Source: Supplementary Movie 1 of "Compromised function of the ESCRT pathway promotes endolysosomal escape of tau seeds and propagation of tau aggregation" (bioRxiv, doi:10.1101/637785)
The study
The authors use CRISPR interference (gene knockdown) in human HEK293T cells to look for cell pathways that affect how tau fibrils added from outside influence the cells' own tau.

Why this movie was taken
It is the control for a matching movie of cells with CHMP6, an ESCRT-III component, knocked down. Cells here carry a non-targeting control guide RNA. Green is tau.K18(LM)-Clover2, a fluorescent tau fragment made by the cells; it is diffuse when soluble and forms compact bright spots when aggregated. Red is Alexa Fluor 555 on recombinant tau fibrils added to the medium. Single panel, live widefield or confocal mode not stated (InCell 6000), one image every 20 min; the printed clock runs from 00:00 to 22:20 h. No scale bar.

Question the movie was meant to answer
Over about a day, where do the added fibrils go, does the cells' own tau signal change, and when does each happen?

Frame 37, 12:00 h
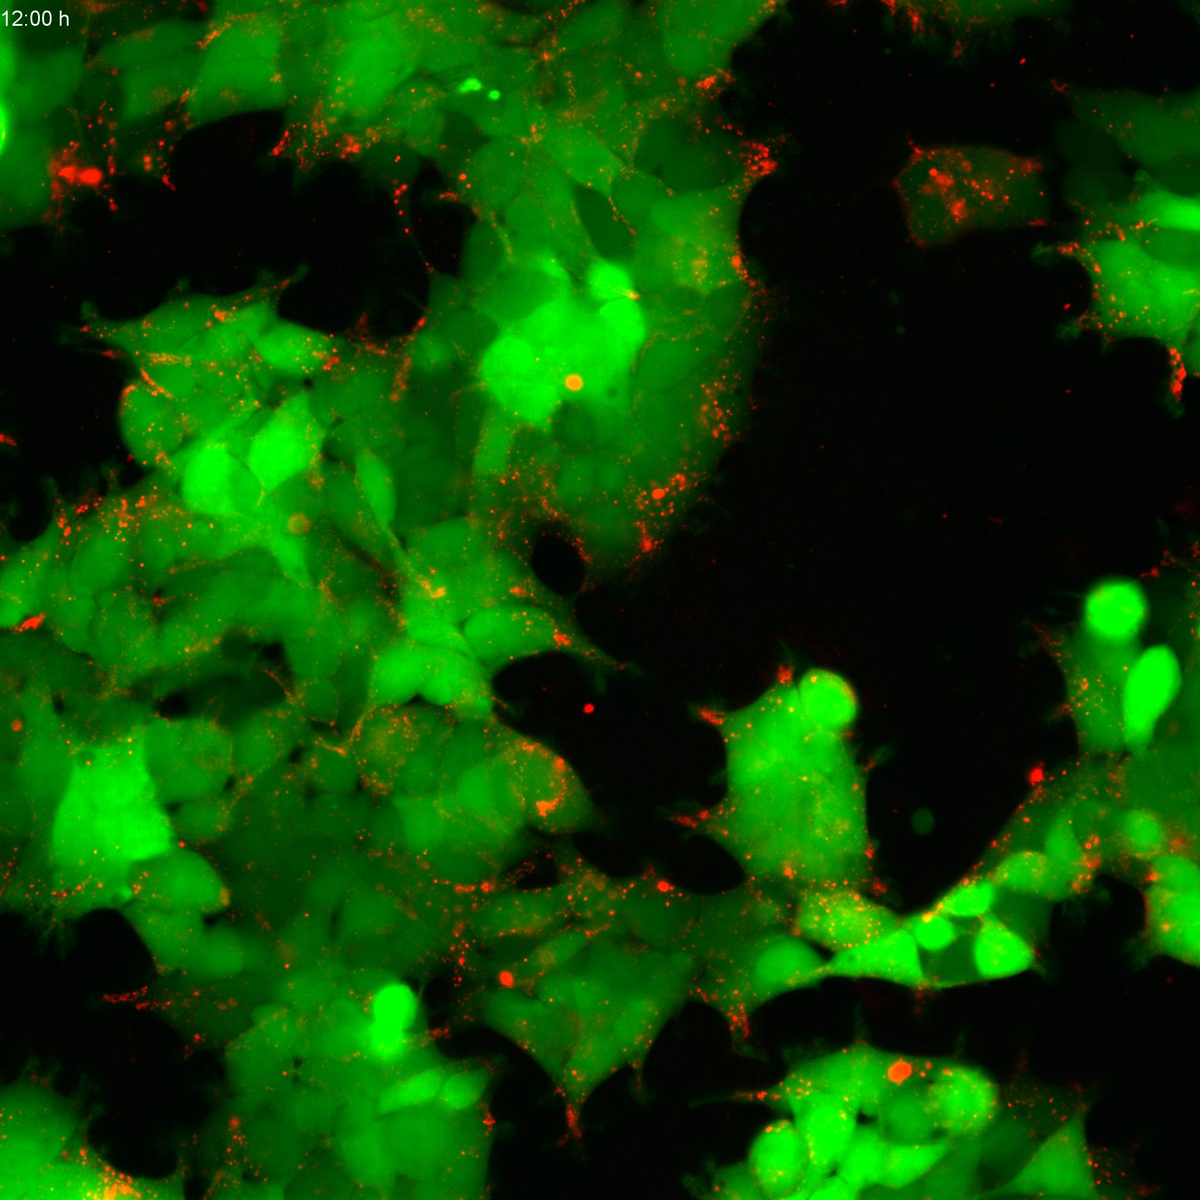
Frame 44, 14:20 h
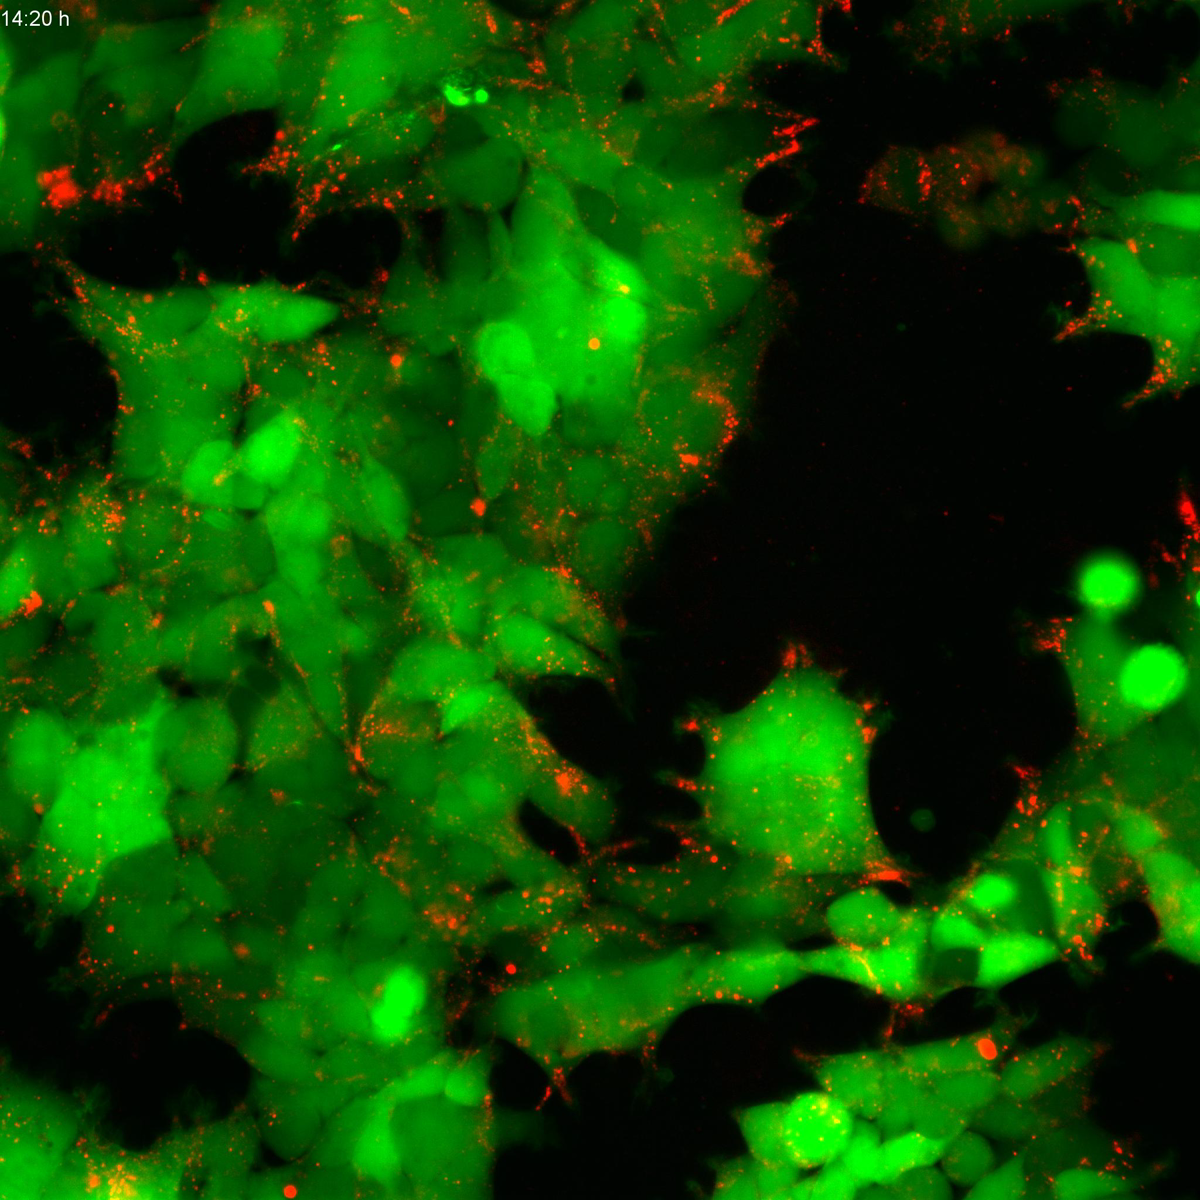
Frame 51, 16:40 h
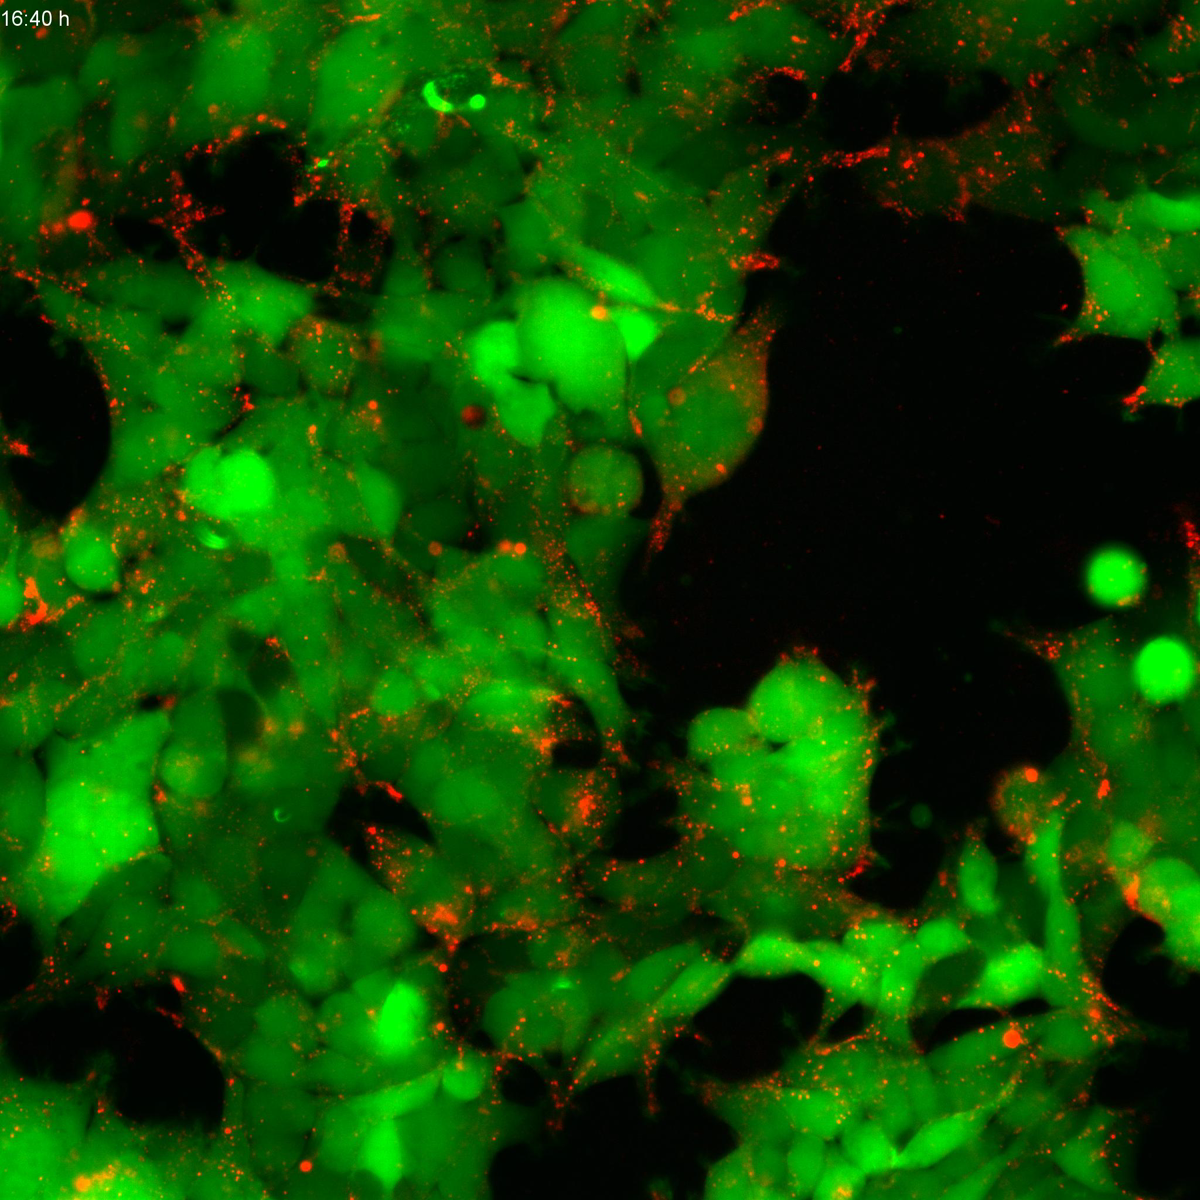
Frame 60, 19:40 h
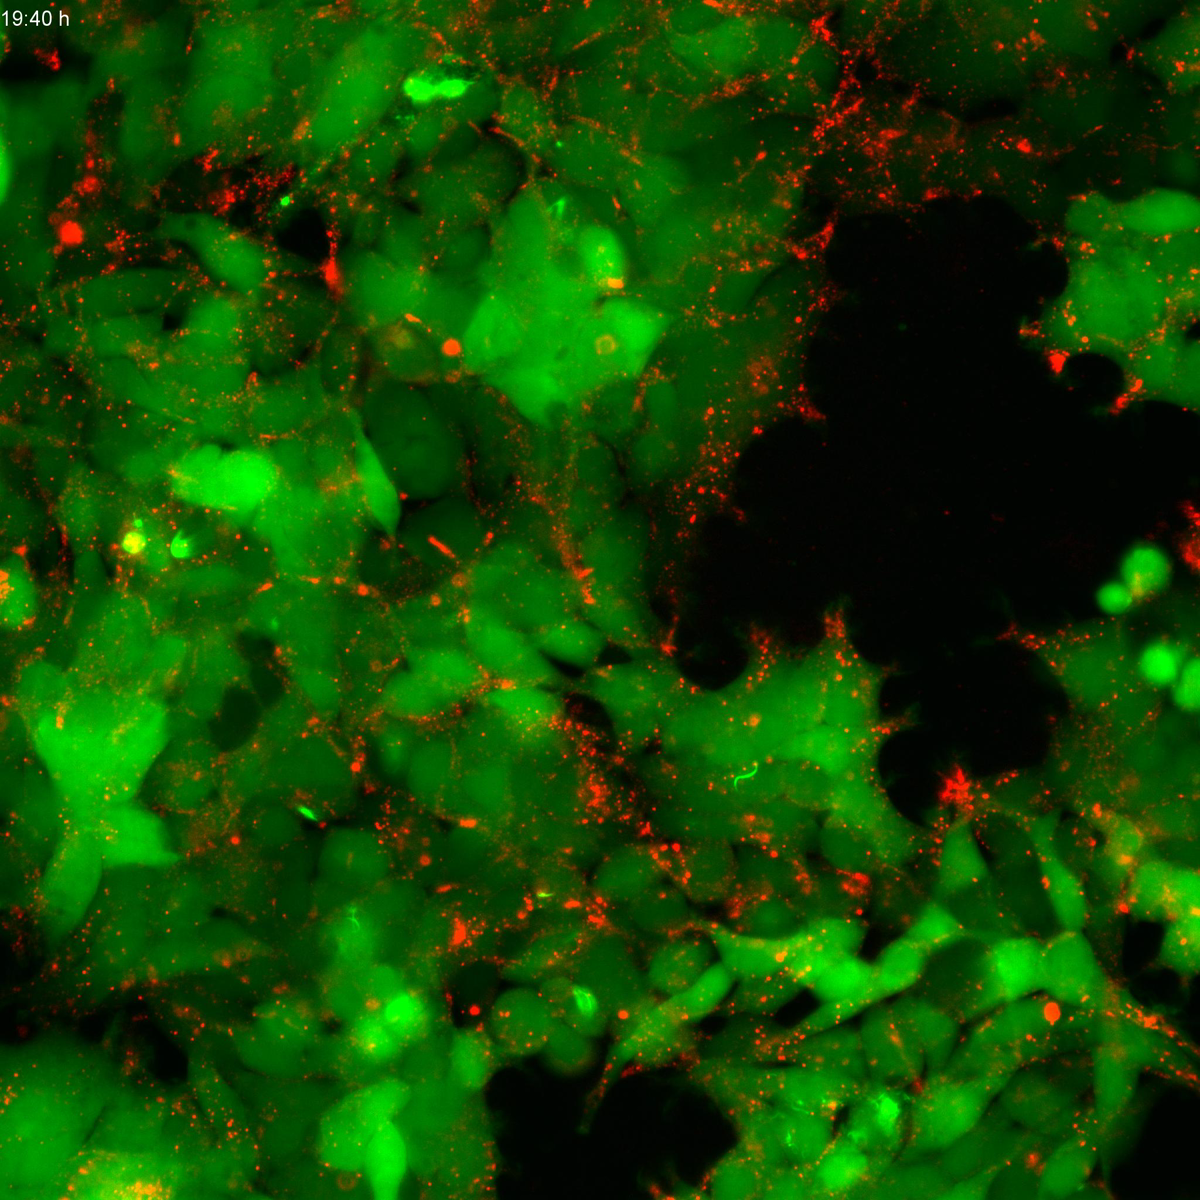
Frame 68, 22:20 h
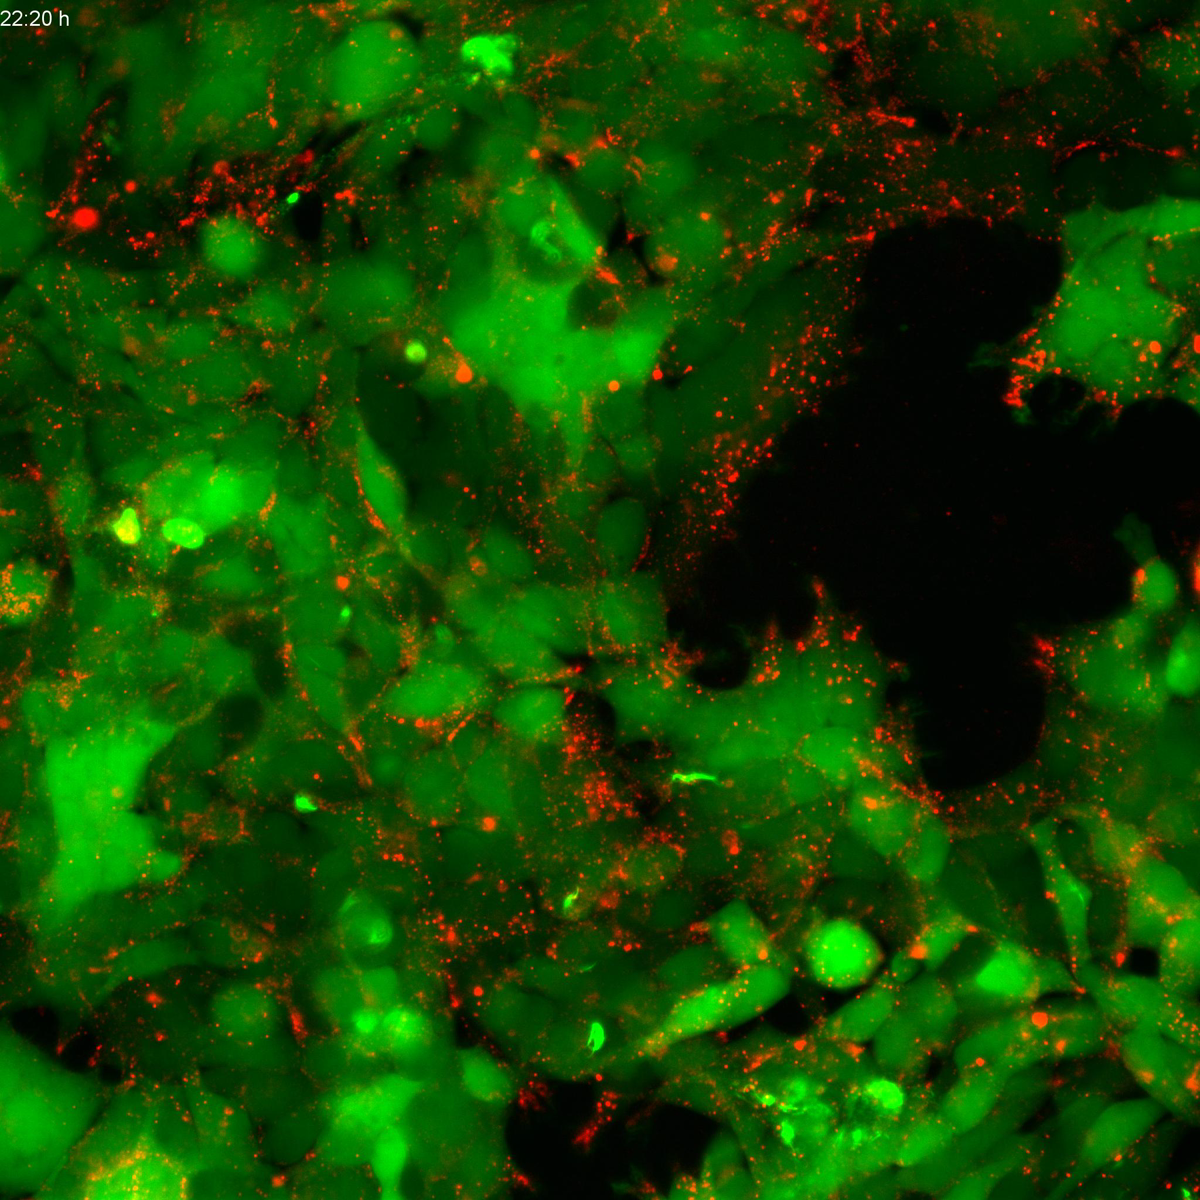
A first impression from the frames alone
Aggregate-like threads and foci appear in neighbouring cells rather than scattered singly. Seen: a compact Clover2 mass grows from about 17:20 h, and nearby cells in the same cluster later hold threads and foci, while most similarly fibril-loaded cells elsewhere stay diffuse. Inference: a shared cause is possible, such as sister cells inheriting small seeds at division, cell-to-cell transfer, a permissive clone, or a locally high fibril dose. The large fibril clump that landed on this cluster at 10:20 h makes the local dose worth testing. One field cannot exclude chance.

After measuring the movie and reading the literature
Tau clumps in neighbours: weak clustering, possible sisters
In one patch of the control movie three touching cells (of about 14 clearly clump-bearing cells in the field) form tau clumps within about two hours of each other, two of them perhaps sisters from one division, but most clump-bearing cells are scattered singly and the grouping is at best borderline against chance.

When fibrils are added to tau-reporter cells, most cells stay diffuse for many hours although they carry fibrils. The first reader noticed several touching cells converting together late in the control movie and asked about a shared cause. No shared cause can be shown here: there is no nuclear marker, only one field, and the clustering test that could be run was mostly negative.

The conversion itself is real. A compact focus is clear in one round cell by 16:40 h, perhaps earlier, and fine threads appear by eye around two neighbouring nuclei at 17:40-18:20 h, then thicken. At least three cells are involved. But these are 3 of 14 clearly positive cells; of the other 11, nine are isolated and two form an adjacent pair. The number of close pairs is unremarkable (p=0.16-0.20, or 0.07-0.09 on a liberal list). Nearest-neighbour spacing is low for the strict list (about 0.015), not for the liberal one (0.08-0.10), and the cluster was chosen after it was seen. In the knockdown movie 1 of 8 frames tested passes p<0.05.

The large fibril clump does poorly as a cause: its carrier cell stayed diffuse to the end, and fibril signal around the cluster was ordinary from 15:40 h. It was high, though, at the pair's position at 14:20 h, so dose is not excluded. Contact transfer fits the order, but two other cells touching the round cell stay diffuse.

Common descent may account for two of the three. At 14:20 h a rounded, fibril-loaded cell fills the spot; at 14:40 h two cells occupy its footprint, with summed green and red close to the mother's. Green was saturated and cells overlap, so the division is probable, not shown. This is one pair. The round cell needs a separate event, the other adjacent pair converts 2-4 h apart, and no other positive cell was traced to a division. Counting the sisters as one event removes the excess of close pairs, though nearest-neighbour spacing stays near 0.03.

Fig. 4A shows control stills only to 16 h, and the passages read do not mention neighbours or lineage; Fig. 3C was not viewed. Inheritance of tau aggregates through division in HEK293 cells is known, as is passage of visible yeast-prion aggregates to both daughters. What remains is one probable sister pair converting together after a visibly clean mother: a lead for a nuclear marker and many divisions, not a finding.

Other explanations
(a) Large clump raised local dose: mostly against. It is seen by frame 32 at (923,1075), moves with an upper-right cell and that cell stays diffuse to frame 68, 0 of 1 carriers converting (automatic tracking failed after frame 43, later frames by eye). Disc-averaged red at fixed cluster points ranks 0.03-0.60 in the field at frames 48-68, and low at R's point (0.03-0.26). Against my reading: rank reached 0.82 (frame 14) and 0.89 (frame 44) at the U/L point, and 0.89 (frame 38) near the clump; the U/L mother carried 21-28 fibril puncta. Cells move, so fixed points are only approximate; a dose effect in that lineage remains open. (b) Transfer from R: order fits (R 1-2 h earlier); two other cells touching R stay diffuse; no bridge seen; ~10%. (c) Permissive clone: the FRET reporter line was monoclonal, the clonality of this Clover2-only line was not established; untested. (d) One cell in several sections: boundaries between U, L and R are visible at frames 50-57; U/L as one binucleate cell ~15%. (e) Chance: not rejected by pair counts.

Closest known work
Nearest opened: PMC11910105: HEK293 clones keep seeded tau aggregates through divisions, and it cites earlier mother-to-daughter inheritance of aggregated tau repeat domain (244-372) in HEK293 cells. Same host and idea; there the aggregates already exist, and no sister timing appeared in the passages read. PMC6048315 (opened): time-lapse of visible NM-GFP aggregates distributed to both daughters in N2a cells, and it cites infection of bystander cells; different protein, aggregates visible before division. PMC6289568 (opened): clonal tau repeat-domain strains, some with thread-like inclusions; no live lineage in passages read. PMC4958257 (abstract only): horizontal prion transmission by vesicles. Left as new: only near-simultaneous conversion of sisters after a visibly aggregate-free mother, n=1 probable pair; not found in 7 searches, which is not proof of absence.

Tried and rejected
Clump as cause (followed; its carrier stays diffuse). Bleed-through for U/L threads. Automated spot counts as cell counts: 20-27 detections at frames 30-54, many of them edges or noise, so hand-picked cells were used. Peak contrast as an onset clock for U and L: not separable from edge signal. S2 as a repeat: too many cells convert. Literature searches for live tau sister-cell conversion: nothing direct.

